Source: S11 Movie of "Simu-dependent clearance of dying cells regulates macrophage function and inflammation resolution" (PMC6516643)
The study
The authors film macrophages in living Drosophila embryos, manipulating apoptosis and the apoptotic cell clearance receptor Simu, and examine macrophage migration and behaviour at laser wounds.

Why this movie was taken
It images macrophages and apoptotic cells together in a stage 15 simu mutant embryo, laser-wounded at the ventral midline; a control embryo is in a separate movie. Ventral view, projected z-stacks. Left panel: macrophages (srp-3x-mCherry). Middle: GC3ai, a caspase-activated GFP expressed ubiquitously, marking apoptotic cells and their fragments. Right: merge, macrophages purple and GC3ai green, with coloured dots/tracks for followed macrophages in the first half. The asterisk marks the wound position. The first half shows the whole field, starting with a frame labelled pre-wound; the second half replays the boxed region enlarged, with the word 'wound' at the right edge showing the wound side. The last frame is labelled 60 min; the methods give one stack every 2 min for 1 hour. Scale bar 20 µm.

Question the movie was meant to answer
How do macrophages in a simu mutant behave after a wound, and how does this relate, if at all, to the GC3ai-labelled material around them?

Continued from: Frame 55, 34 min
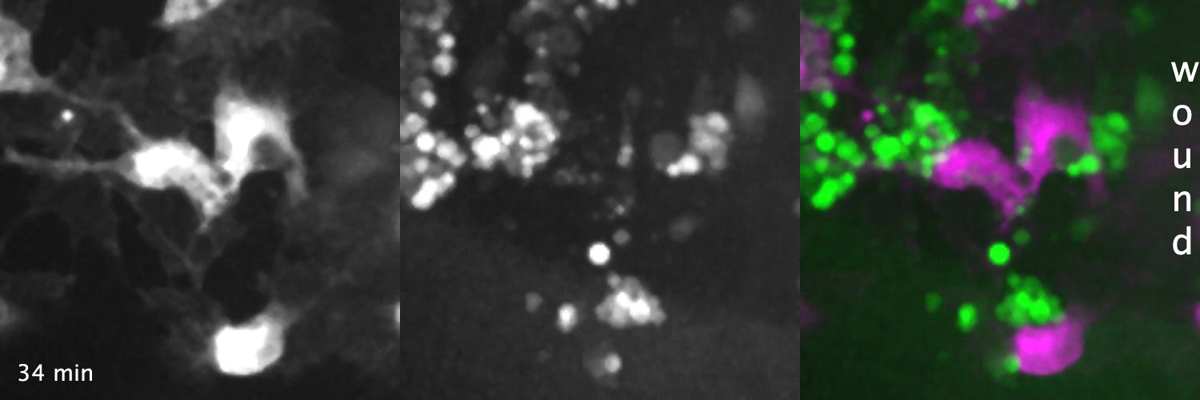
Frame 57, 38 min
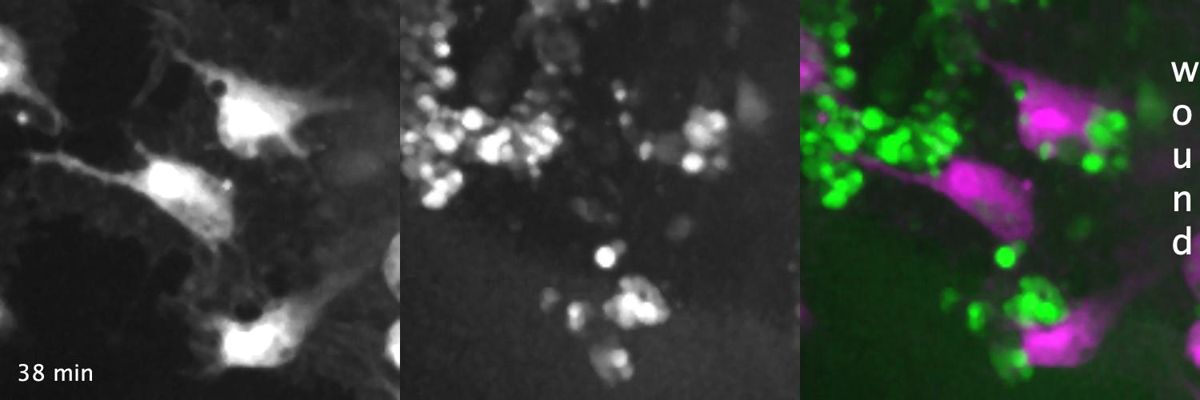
The two leading macrophages now let go of each other. The flank cell thins its descending process to a point by 36 min and retracts it by 38 min, then sends short processes woundward. Their contact was therefore only prolonged, and delayed repulsion is possible again. The vacuolated cell also loses its thin link to a macrophage behind, keeping a stub and its longer tail, yet its body barely advances.

The flank cell now gives better evidence of uptake without Simu: a GC3ai particle coincides with a dark vacuole at its rear, and both move together. The dim corpse stays nearly still, but its matching hollow is gone and the cell merely overlaps it, so nothing shows that corpse being taken in.

The rounded macrophage beyond the flank debris repolarises, forming a tip by 36 min and a long woundward process by 38 min. Its body stays against the corpses, so they have not abolished its protrusive response, though the process may be reaching toward macrophages arriving nearby. The large clusters persist.

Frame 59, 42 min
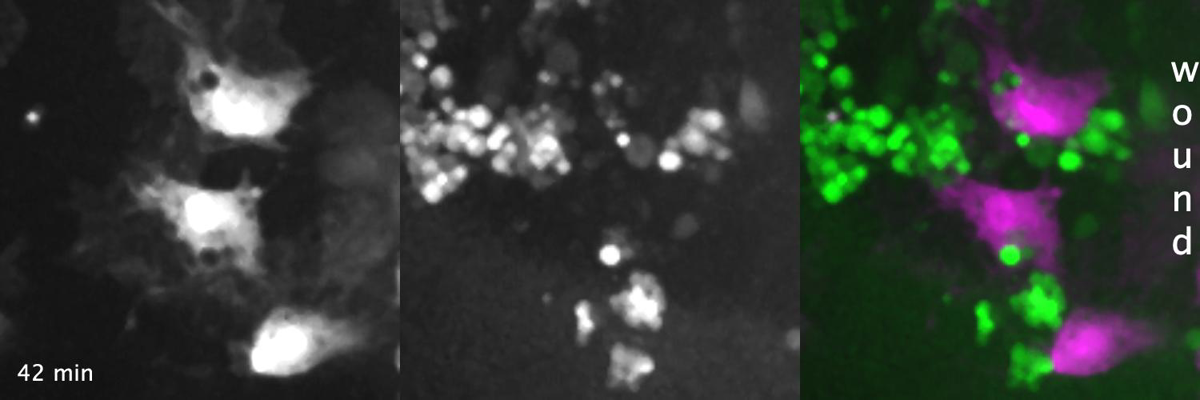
One macrophage takes hold of a corpse while another lets go of corpses and moves toward the wound. The vacuolated cell from behind rounds its front, and by 40 min a thin macrophage-marked rim encircles a bright GC3ai bead, drawing it slightly toward the body. By 42 min the body has moved sideways onto the bead, now within a dark, rimmed hollow, and the long tail has shortened to a ruffled stump. This is probably phagocytic-cup formation without Simu, perhaps through another receptor such as Draper; sealing is not resolved. The cell had already stopped advancing several minutes earlier, so capture need not be what stopped it.

The macrophage beyond the flank debris loses the hollow that held a GC3ai cluster and moves woundward by 40 min, its long process shortening into a broad, tapered front. The cluster stays behind, so contact need not end in uptake.

The flank cell sends out a long woundward process at 40 min but retracts it. Its GC3ai-positive vacuole moves forward and back with it, supporting internal cargo. The large clusters persist.

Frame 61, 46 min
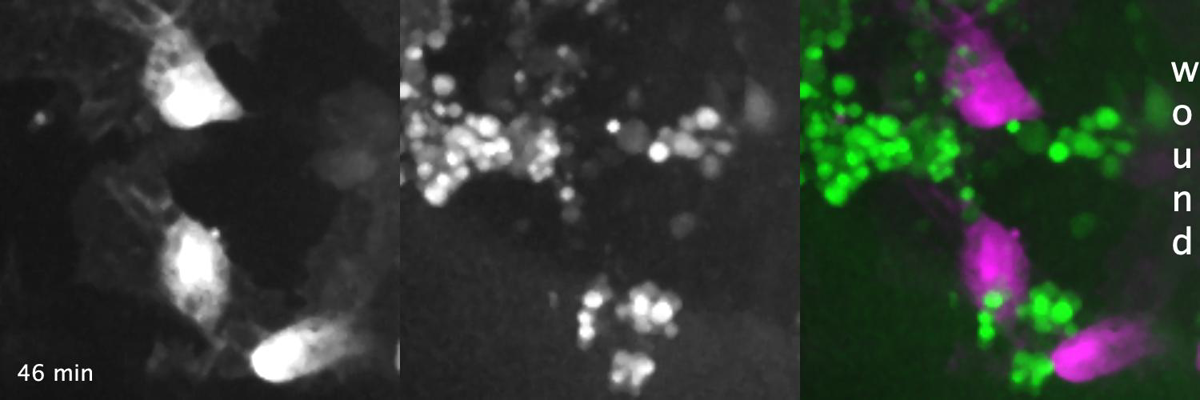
Macrophages on the corpse-rich side are now putting their movement into corpse handling or retreat rather than wound migration. The vacuolated cell from behind crawls away from the midline into the flank debris. By 44 min two rounded vacuoles sit inside it, one holding the bright GC3ai bead; the bead then travels with the body to 46 min. This makes engulfment without Simu more convincing, and the cell still moves with its cargo. Its tail thins into fibres, and small GC3ai bodies trail from the midline cluster alongside them, probably tethered.

The flank cell withdraws its wound-side front and backs off, carrying GC3ai-positive vacuoles. The dim corpse and bead ahead stay behind, intact, so it leaves without having engulfed them. A new tip points woundward by 46 min, but its body has not followed.

The macrophage beyond the debris slips back at 44 min, then reshapes beside the corpses, so its woundward move was not sustained. A fading wound cue or local contacts could explain this. The large clusters persist.

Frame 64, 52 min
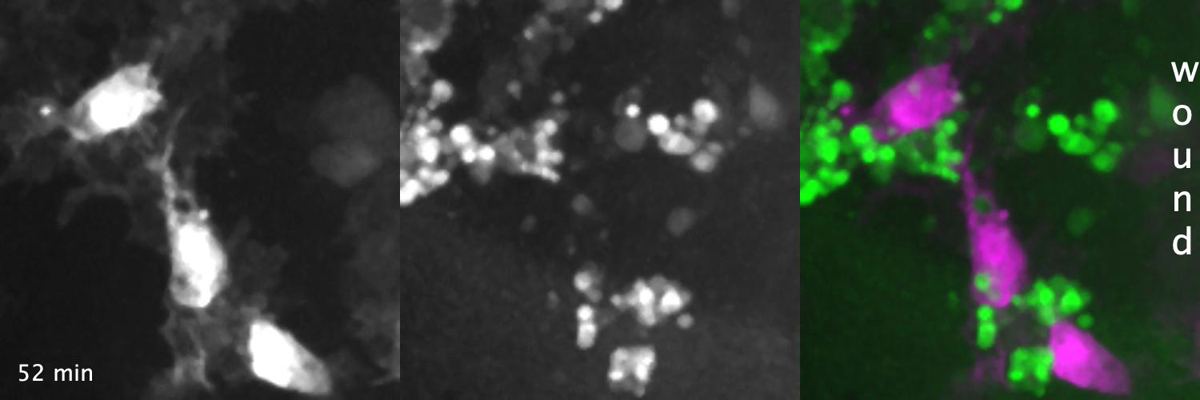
The flank macrophage now abandons its wound-facing front and crawls back toward the midline corpses. At 48 min it has fine processes on both sides, but by 50 min the one pointing away from the wound thickens, and by 52 min the body follows, leaving a ruffled rear on the wound side. The dim corpse and bead ahead are left behind. Reduced wound attraction or a pull from corpses would fit.

The vacuolated macrophage gives further evidence of uptake without Simu: a dim GC3ai body that trailed behind it at 46 min occupies a dark, rimmed hollow at 48 min and stays there to 52 min, so that trailing material was partly being captured. It then extends a thick process toward the corpse cluster and the flank cell. Their fine processes meet near 50 min, so contact repulsion may also have driven the flank cell's retreat.

The macrophage beyond the debris retracts its woundward extension, rounds up, then elongates away from the midline. The large clusters rearrange but persist.

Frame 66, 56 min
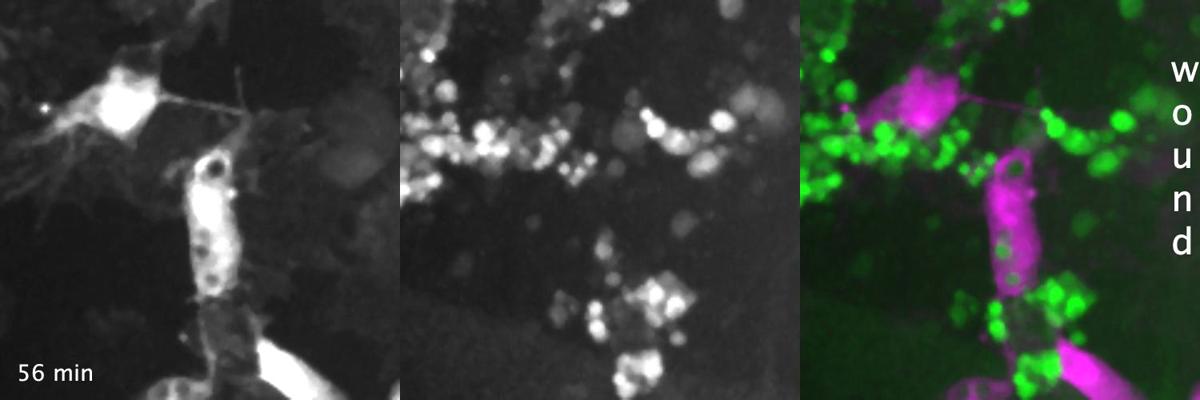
The vacuolated macrophage is migrating again with its cargo, mainly across the midline and partly woundward. It sends a long process forward at 54 min; by 56 min its body has filled the front and the process tilts woundward, meeting the tip of the next corpse cluster. The dim GC3ai body in its front vacuole and two GC3ai-positive vacuoles at its rear advance with it, while the paired beads behind stay put. That separates engulfed from merely touching material and strengthens the case for uptake without Simu.

The flank macrophage's retreat stalls. It points a tip at the vacuolated cell by 54 min, and by 56 min a thin, straight thread joins their processes, probably drawn out as the vacuolated cell's process swings woundward. Contact has therefore not yet separated them.

Small beads string out from the midline cluster toward the vacuolated cell, perhaps tethered to its side processes. Beyond the flank debris, one macrophage slides mostly out of view as another vacuolated one enters. The large clusters persist.

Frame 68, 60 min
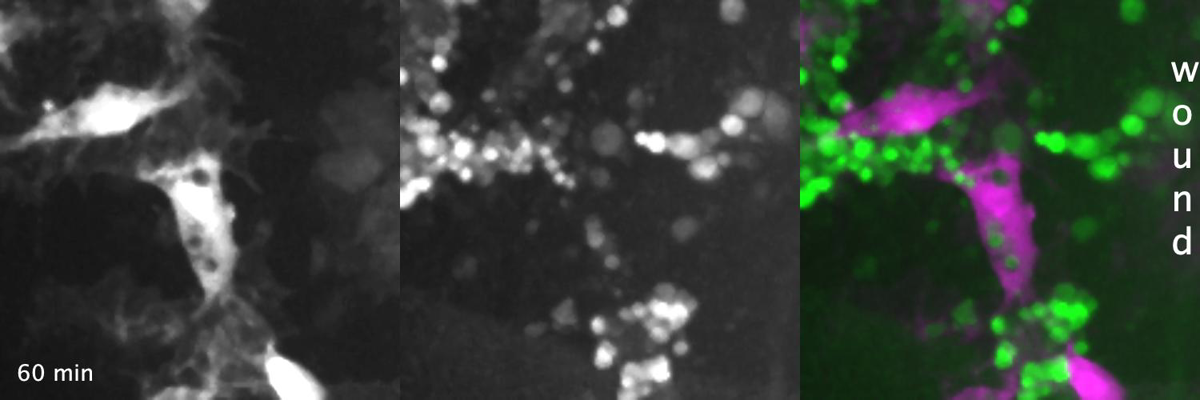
The vacuolated macrophage gives up its woundward turn and ends the hour beside corpses. By 58 min the thread to the flank macrophage is gone and its body has pulled forward. It broadens its front toward the midline GC3ai cluster, leaving a forked process on the wound side that largely fades by 60 min. A side arm then overlaps the cluster's end beads, which may be attraction or early capture. Its GC3ai-positive vacuoles advance with the body and slip back slightly with it, supporting internal cargo.

The flank macrophage barely travels. It spreads a short lamella at 58 min, then stretches both ways by 60 min, its tip nearing ruffled sheets of an arriving macrophage. Faint lamellae still fill the gap between the former partners, so losing the thread need not mean full repulsion.

The large clusters persist. Across this replay, corpse-laden macrophages could protrude, migrate and engulf without Simu, but some did not sustain wound migration. That fits corpse competition or a fading cue; the control must separate them.

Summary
Macrophages patrol the embryo by extending lamellipodia, engulf dying cells and crawl toward tissue damage. Without Simu, which helps capture apoptotic cells, GC3ai-positive corpses surround many of them before wounding, and most of this material lies outside macrophages. After wounding, one neighbour hugs the wound edge from the first stack, and macrophages from the corpse-poor side line the margin by 8 min. The corpse-rich side responds later and unevenly: one midline macrophage leaves its cluster and reaches the margin by about 16–20 min, while others stretch, stay or slip back. Arrivals pack along the margin by 26–34 min and mostly remain there, reshaping into a strand by 58 min.

The replay shows corpse-associated macrophages protruding and migrating, but rarely sustaining a wound heading. The flank macrophage comes from about 59 to 39 µm of the wound centre by 26–30 min, stalls, then is back at about 60 µm by 52–60 min. A vacuolated macrophage first drifts away, surges to about 50 µm at 30 min, takes up GC3ai-positive material at 40–48 min, then moves mainly across the midline and ends beside corpses, still about 45 µm away. The large clusters rearrange but persist throughout.

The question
The movie answers this partly. Macrophages in this simu mutant can reach the wound and mostly stay for the hour, but those among corpses respond less consistently. Neither corpse contact nor internal cargo blocks migration: the midline macrophage carries GC3ai-positive vacuoles past a cluster (8–20 min, replay). Yet the flank macrophage turns back (46–52 min) and the vacuolated one engulfs debris and finishes against a cluster (40–60 min). In the companion control embryo, GC3ai is sparser and mostly inside macrophages, and by about 28 min macrophages cover roughly three quarters of the wound area against about a third here, and remain dense to 60 min. This contrast fits uncleared corpses distracting macrophages from the wound. It is one embryo of each kind, the control field holds more macrophage signal, and a fading cue, macrophage contacts or loss of Simu itself could also contribute, so cause is not established.

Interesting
1. Uptake continues without Simu: GC3ai bodies enter rimmed vacuoles and travel with macrophages (40–60 min). Another receptor, such as Draper, may suffice. I am fairly confident of uptake, but not of the receptor. Higher-resolution imaging with a membrane and phagosome pH marker, plus simu; draper double mutants, would test both.

2. Macrophage contacts may redirect wound migration. Processes meet and withdraw around 20 min, but other contacts last from 32 to about 36 min or draw into a thread at 56 min. I am moderately confident that contact matters, since the wound cue and corpses confound it. Compare turning after contact and without it, with microtubules labelled or contact repulsion disrupted.

3. Corpses may tether macrophages mechanically. Clusters stretch and recoil (18–20 min) or move with a cell front (26–30 min), and beads follow retreating rears. This could slow escape, but tissue movement remains possible (the corpse field shifts about 3 µm woundward in the first 8 min), so confidence is low to moderate. Sever the links by laser and measure recoil, using an epithelial marker to correct for drift.

